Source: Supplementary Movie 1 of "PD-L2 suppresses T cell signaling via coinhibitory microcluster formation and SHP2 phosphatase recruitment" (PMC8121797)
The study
The authors place mouse T cells on glass-supported lipid bilayers that stand in for an antigen-presenting cell, and use live imaging and functional assays to compare what the two ligands of the coinhibitory receptor PD-1, PD-L1 and PD-L2, do to T cells.

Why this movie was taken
It is part of the basic description of PD-1 at the T cell-bilayer contact. Primary CD4+ T cells from AND-TCR transgenic mice lacking endogenous PD-1 were transduced with mouse PD-1-EGFP; the grey signal is PD-1-EGFP, seen by TIRF microscopy, which lights up only the part of the cell close to the bilayer. All bilayers carry I-Ek loaded with the MCC 88-103 peptide (antigen) and the adhesion molecule ICAM-1. Three panels: left, no PD-1 ligand; middle, with PD-L1; right, with PD-L2 (150 molecules/µm2 each). One frame every 2.5 s, clock 0 to 180 s. Scale bars 5 µm.

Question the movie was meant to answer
How is PD-1 distributed at the contact surface over time, and does this depend on whether, and which, ligand is in the bilayer?

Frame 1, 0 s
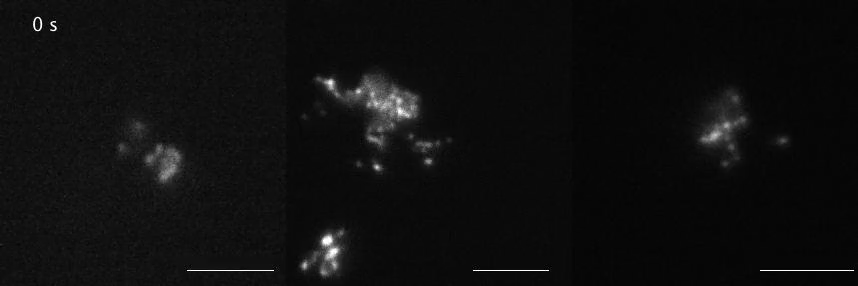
These CD4+ T cells are starting to form immune synapses with a bilayer standing in for an antigen-presenting cell. The AND TCR reads I-Ek-MCC, LFA-1 grips ICAM-1, and actin-driven protrusions spread the membrane. In T cells generally, TCR microclusters form where the membrane touches, then move inward with actin flow. Ligand-bound PD-1 can join them and recruits SHP2, which dampens signalling [PMC10244369]. PD-L1 and PD-L2 both bind PD-1, and for the human proteins PD-L2 has 3-4 times the affinity [PMC3636866]. Because these cells lack endogenous PD-1, PD-1-EGFP is their only PD-1, and the comparison asks whether ligand binding gathers and positions it.

At 0 s all three cells are touching down through small, irregular footholds rather than a full round contact, since TIRF reveals only membrane close to the bilayer. Without ligand, PD-1 lies in a couple of faint, fairly smooth patches about 2 µm or less across. On PD-L1, there is a broader patch plus separate outlying footholds, one of them on a thin strand that could belong to an adjoining cell, and PD-1 is already concentrated in bright puncta; part of a second cell shows the same. On PD-L2, PD-1 forms puncta and a short streak within one small contact, with one isolated spot. This suggests that ligand traps PD-1 on first touch, though uneven membrane closeness could also brighten spots, and the cells may differ in contact stage and expression.

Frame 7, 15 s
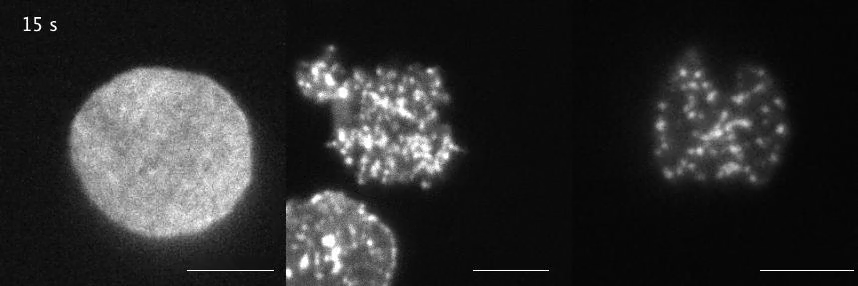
All three T cells are spreading from scattered footholds into a broad synapse, and ligand now decides how PD-1 is arranged within it. Without ligand, the contact widens to nearly 11 µm, its edge advancing fastest at first and then slowing as clefts seal. This probably reflects actin-driven protrusion backed by LFA-1 grip on ICAM-1. PD-1 simply fills the new membrane almost evenly, so antigen and adhesion alone are not clustering it.

On PD-L1 and PD-L2, each cell's footholds grow together while new PD-1 puncta appear out to the advancing margin, as expected if freshly landed membrane meets ligand and captures PD-1 within seconds. One outlying PD-L1 foothold instead rounds up as the contact of an adjoining cell, which fills with puncta too. The smooth ligand-free contact makes uneven membrane closeness a less likely cause of the puncta. Membrane between puncta looks dim on PD-L2, perhaps because its higher affinity leaves little free PD-1, but expression and display scaling could differ. PD-1 is not yet gathered into one central cluster, so clustering precedes any large-scale inward transport.

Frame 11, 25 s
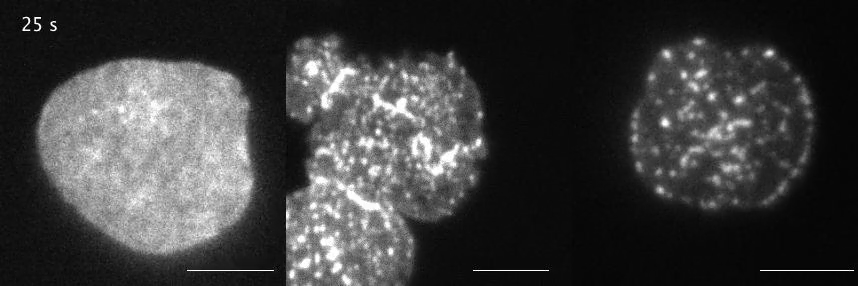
The T cells are still spreading, and on either ligand PD-1 is captured into clusters as new membrane lands. On PD-L2, the last clefts seal by about 25 s and the contact rounds up from about 7.5 to 10 µm. A row of fresh puncta then lines its margin while the older central streaks largely stay put. This fits capture of unbound PD-1 at the advancing edge, with little net inward transport yet.

On PD-L1, the contact also fills its gaps and gains many small puncta, but more diffuse PD-1 remains between them. Several older clusters sharpen into a branched streak and a loop, perhaps where merging footholds trapped PD-1 or membrane folded. Bright lines also form where this cell meets its neighbours, which could be doubled membrane or PD-1 gathered at the abutting edges.

Without ligand, the contact reaches about 12 µm and PD-1 stays mostly diffuse. Faint interior patches emerge by 25 s, possibly from closer membrane apposition or weak association with TCR microclusters.

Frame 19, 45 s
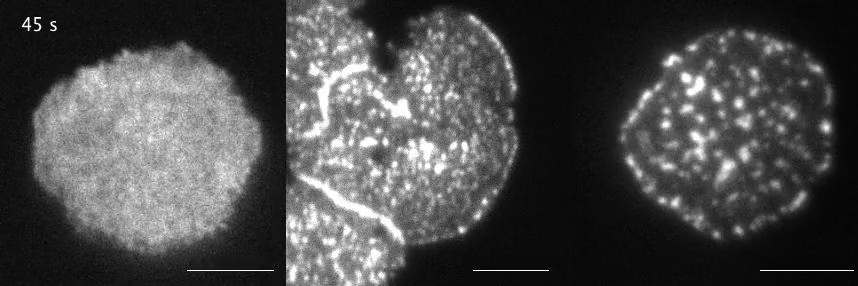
The three contacts now differ in how far they have spread: the ligand-free one peaks, the PD-L2 one is slowing, and the PD-L1 one is still extending fast. On PD-L2, the contact widens from about 10 to 12 µm, and the central streaks give way to brighter, well-separated puncta while a nearly complete row of marginal clusters persists. Small clusters probably merge as actin flow moves them, but they drift inward only slowly, at about 10 nm/s or less, and have not gathered centrally.

On PD-L1, membrane that had landed at the free margin lifts off again at about 27-30 s, leaving detached rows of PD-1 puncta, then the margin re-extends and its contact area roughly doubles between 35 and 45 s. The new edge is lined by a thin, nearly continuous band of PD-1, consistent with capture as membrane lands. The loop breaks into a band of short puncta, which favours a transient membrane fold or trapped PD-1 that redistributed. The branched streak persists and nearly joins the lengthening seam with a neighbour, so it may be part of a boundary rather than an internal cluster.

Without ligand, the contact peaks near 13 µm at about 35-40 s and the smooth edge turns serrated, probably as protrusion gives way to local retraction. PD-1's faint patches fade, so they were not stable clusters.

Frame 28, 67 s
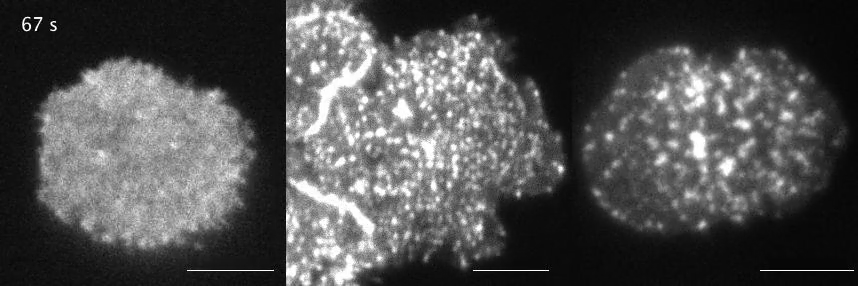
The no-ligand contact has stopped spreading and draws back, while both ligand-bearing contacts break their round outline and push out lobes. Ligand-bound PD-1 also starts moving from rim to interior: on both ligands the outer puncta now drift inward at roughly 25-40 nm/s, while those near the centre hardly move. On PD-L2, the contact stretches from about 12.5 to 14.5 µm along one axis and narrows along the other. Its marginal row thins, and a cluster already seated near the centre by 45-50 s brightens, probably fed by actin flow, though full central gathering is absent. One new lobe holds mostly diffuse, dim PD-1, perhaps because free receptor is running low there.

On PD-L1, the smooth rim buckles by 50 s, then lobes re-extend, one by about 2 µm. Puncta now pack the interior. The branched streak shrinks to a compact cluster and separates from the seam, favouring trapped PD-1 inside the contact over a lasting boundary.

Without ligand, the contact shrinks to about 12 µm, its area down by about an eighth, and its edge flickers with short spikes. PD-1 remains mostly diffuse; one small spot, perhaps a vesicle, appears at about 65 s.

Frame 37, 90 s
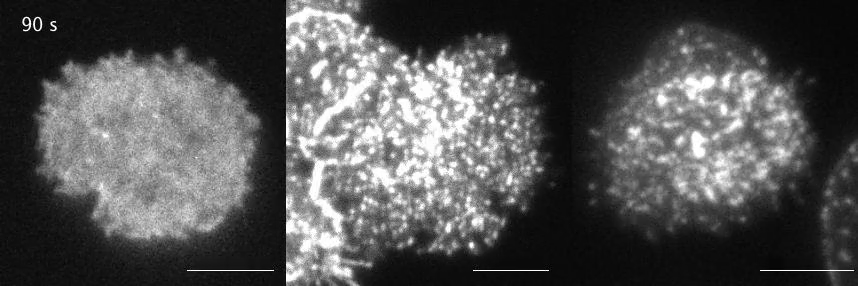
Ligand-bound PD-1 is now being gathered inward on both ligands as the spread contacts begin to contract. Inward drift is at its clearest here, about 40-55 nm/s near the margin and 20-25 nm/s at 2-3.5 µm from the centre, whereas lamellipodial actin in Jurkat T cells flows at 85-95 nm/s [PMC5778112]. On PD-L2, the margin turns spiky from about 75 s and the long axis recoils from about 14.5 to 13 µm. Puncta crowd into the interior, some joining into short streaks, and leave a sparser rim. The bright central cluster barely moves while its surroundings drift toward it, probably on actin flow, though contraction also packs them. A new lobe extends on one side by 90 s, again dim with small puncta. A second cell that lands at about 75-80 s forms PD-1 puncta too.

On PD-L1, the free edge rounds up by about 80 s as gaps fill and the protruding lobe retracts. Interior puncta then brighten and coalesce into an irregular central mass, still short of a single compact cluster. The two seams with neighbours swing closer by 80 s, then kink and branch by 90 s, consistent with cells pulling on shared edges. PD-1 signal on both ligands keeps rising although these contacts are no longer growing, so receptor is still being retained there.

Without ligand, a notch opens at the margin near 80 s, yet PD-1 stays mostly diffuse and its density does not rise, so edge remodelling alone does not concentrate it.

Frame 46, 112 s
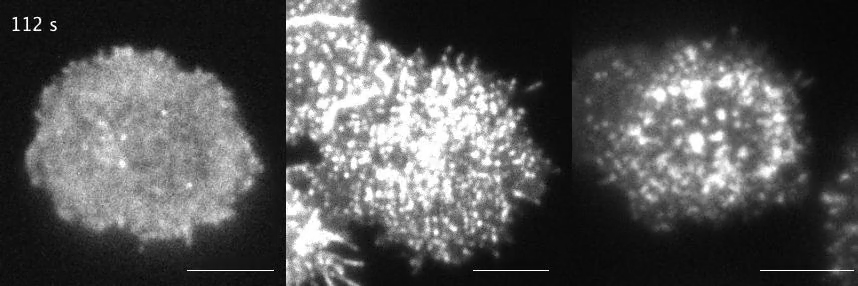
The T cells on ligand are consolidating PD-1 into coarser groups while their margins keep remodelling. On PD-L2, the fine interior puncta resolve by about 100 s into better-separated clusters, and a short streak shrinks to a spot by 110 s, probably as neighbours merge. The bright central cluster stays put. Outer clusters still drift inward at about 20 nm/s but slow to about 10 nm/s within 3.5 µm of the centre, so they pile up into a loose ring instead of reaching it. A lobe retracts after 100 s while a dim one spreads smoothly out from another part of this cell's own margin. The clusters lining the old lobe's base persist, suggesting they are held in the stable core.

On PD-L1, one neighbour pulls away from about 95 s, breaking its seam and leaving spiky retraction fibres, so that line depended on cell-cell abutment. The other seam shortens but survives. The margin becomes spiky with radially aligned puncta as the central mass brightens, and puncta in the outer contact stream inward at about 40-50 nm/s, direct support for inward transport.

Without ligand, the notch fills by 105 s. Several small spots and a faint patch are present, perhaps vesicles, but PD-1 remains mostly diffuse.

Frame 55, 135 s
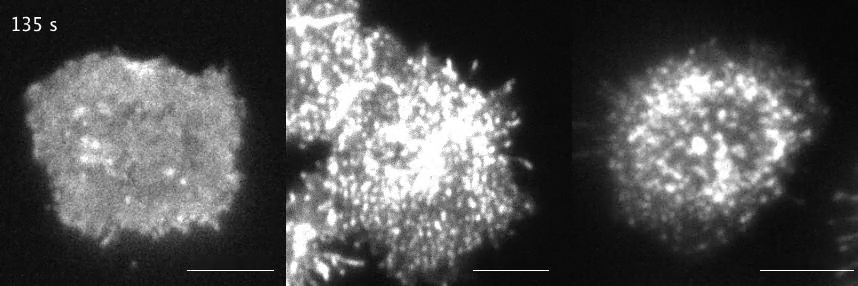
PD-L1 and PD-L2 now organise PD-1 differently, while all three T cells keep reshaping their margins. On PD-L1, PD-1 builds into a brighter, broader, irregular central mass, leaving a small dimmer gap inside it, and puncta in the surrounding contact form short radial streaks. They still move inward, at about 15-30 nm/s, probably on actin flow. Dim lobes spread at the far margin from about 125 s and beside the surviving seam by 127 s, initially with few clusters.

On PD-L2, the bright cluster holds its place inside a loose ring of PD-1 about 3 µm from the contact's centre that does not close in. Clusters beside the bright one merge into a coarse group by 120 s, while much of the ring is finer again by 135 s; small-scale detail is as sharp as before, so this looks like real splitting or arrival of new small clusters. The dim side lobe fades by about 130 s, leaving thin fibres attached to the cell, as expected for its own retracted lobe, while others extend elsewhere.

Without ligand, the contact turns triangular by about 130 s, then squarish by 135 s. A bright edge, probably a ruffle or fold, small spots and faint interior patches appear, but PD-1 stays mostly diffuse.

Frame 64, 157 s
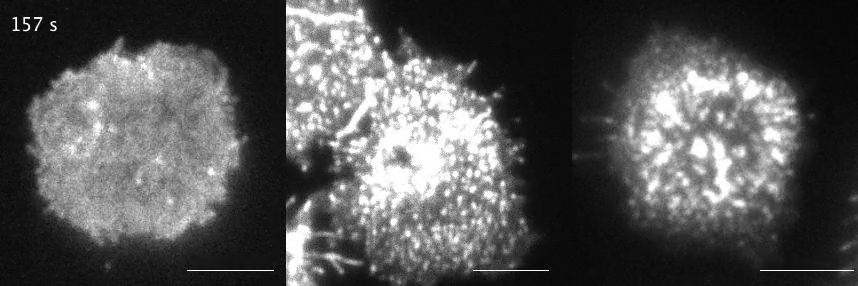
PD-1 on PD-L1 is held in a broad, irregular central accumulation whose brightest part covers roughly 20 µm2, and a gap inside it darkens by 137 s into a pocket about 1-1.5 µm wide, deepest near 150 s. In similar T cells, human PD-1 on PD-L1 joins TCR clusters and moves to the synapse centre [PMC10244369]; here a locally PD-1-poor zone is possible, but membrane lift-off would look similar, and TCR is not imaged. Puncta outside this mass become more separated and still drift inward at about 25 nm/s, while the retracting neighbour pulls back further, leaving fibres.

On PD-L2, the ring coarsens again from 140 s, and clusters beside the bright central one join by 150 s into a streak about 3 µm long that persists. The ring itself has stalled: clusters outside it creep inward at about 15 nm/s, those within it at about 5 nm/s. A new lobe spreads after 145 s with diffuse, dim PD-1, so clusters remain in the core but are still dispersed.

Without ligand, the contact becomes triangular, pushes out a short-lived lobe near 150 s, then rounds up. PD-1 stays mostly diffuse, so this remodelling does not gather unbound receptor.

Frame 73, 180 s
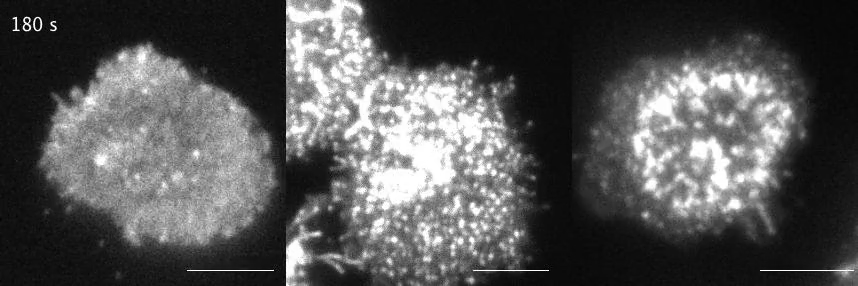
At three minutes, ligand binding still holds PD-1 in clusters while the T cells keep remodelling their edges. On PD-L1, the central pocket narrows and becomes shallower by about 175 s but is still a small dim gap at 180 s, inside a broad, irregular PD-1 accumulation. Its partial refilling could be cluster rearrangement or membrane settling back onto the bilayer; without TCR or membrane labels it neither shows nor excludes a zone that PD-1 avoids. The surviving seam kinks and branches as both cells reshape.

On PD-L2, the streak shortens and by about 175 s becomes a hooked, coarse cluster with the central one, probably by merging. The surrounding ring stays roughly 7-8.5 µm across, although dim lobes spread up to about 3 µm beyond it, so cluster position is uncoupled from the moving margin. Total PD-1 in this contact has levelled off since about 150 s.

Without ligand, the margin notches near 170 s, then advances past the notch by 180 s. A few mobile spots persist, one ending well inside the new edge; they could be vesicles or rare TCR-associated PD-1. Most PD-1 stays diffuse, so either ligand appears sufficient to cluster it, whereas the PD-L1/PD-L2 difference in layout rests on single cells.

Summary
The T cells read I-Ek-MCC through the TCR and grip ICAM-1 through LFA-1, spreading from scattered footholds at 0 s into broad contacts by 25 s. Without ligand, PD-1 fills the new membrane almost evenly. On PD-L1 or PD-L2, ligand probably traps PD-1 as membrane lands: puncta are present at first touch and line much of the advancing PD-L2 margin at 25 s. From about 45 to 105 s, edges buckle, re-extend and contract while puncta drift from rim to interior at up to about 40-55 nm/s, probably carried by actin flow and merging; later the drift slows. PD-1 also keeps accumulating: the PD-L2 contact roughly doubles its total signal from 30 to 150 s while its area grows by only about a third. By 135-180 s, the PD-L1 cell has built a broad, irregular central accumulation with a small dim gap. The PD-L2 cell keeps a coarse central cluster inside a loose ring, with dim lobes beyond it. The ligand-free contact also remodels, with only faint patches and a few small spots and no rise in PD-1 density, so edge movement alone does not gather PD-1. In other work, ligand-bound PD-1 in TCR microclusters recruits SHP2 [PMC10244369]; this movie does not show signalling.

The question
PD-1 distribution depends on ligand: it stays mostly diffuse without one and forms clusters on either PD-L1 or PD-L2. Frames at 25, 90 and 180 s show this best; 0 s hints that clustering begins on contact. Over time, clusters move from being spread across the contact, margin included, to coarser interior assemblies, seen at 135 and 180 s. Partly visible neighbours on both ligands form puncta too. Which ligand matters is answered only partly. PD-L1 gives a central mass and PD-L2 a central cluster plus ring, but each condition rests essentially on one complete cell; expression, display scaling and neighbours may differ, and the brightest PD-L1 regions are clipped, hiding their inner structure. TCR is not imaged, so co-clustering with it is untested.

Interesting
1. On PD-L2, total PD-1 rises until about 150 s and then levels off, while the outer micrometre dims by about a third between 30 and 180 s, and late lobes (90, 180 s) hold few bright clusters. Free PD-1 may be running low, although inward flow or looser adhesion at the edge could look similar. Confidence in the pattern is good for this cell, low for the cause. Vary PD-1 expression, photobleach lobes, and image labelled PD-L2 with a membrane marker.

2. The PD-L2 ring (135-180 s) keeps its place while the margin moves beyond it, and inward drift falls from about 15 nm/s outside it to about 5 nm/s within. Actin or integrin structures may hold the clusters, or membrane may lift between ring and centre. Confidence in the pattern is high for this cell, low for the cause. Image TCR, F-actin and ICAM-1 together, inhibit actin or myosin, and score many cells.

3. Bright PD-1 seams form where PD-L1-panel neighbours meet (25, 90 s), and one vanishes when its cells part. They are more than twice as bright as the membrane between puncta; upright, doubled membrane or PD-1 binding ligand on the adjacent T cell could explain this. Confidence in the cause is low. Compare with a membrane dye, use ligand-deficient T cells, and look for seams between touching cells on ligand-free bilayers.

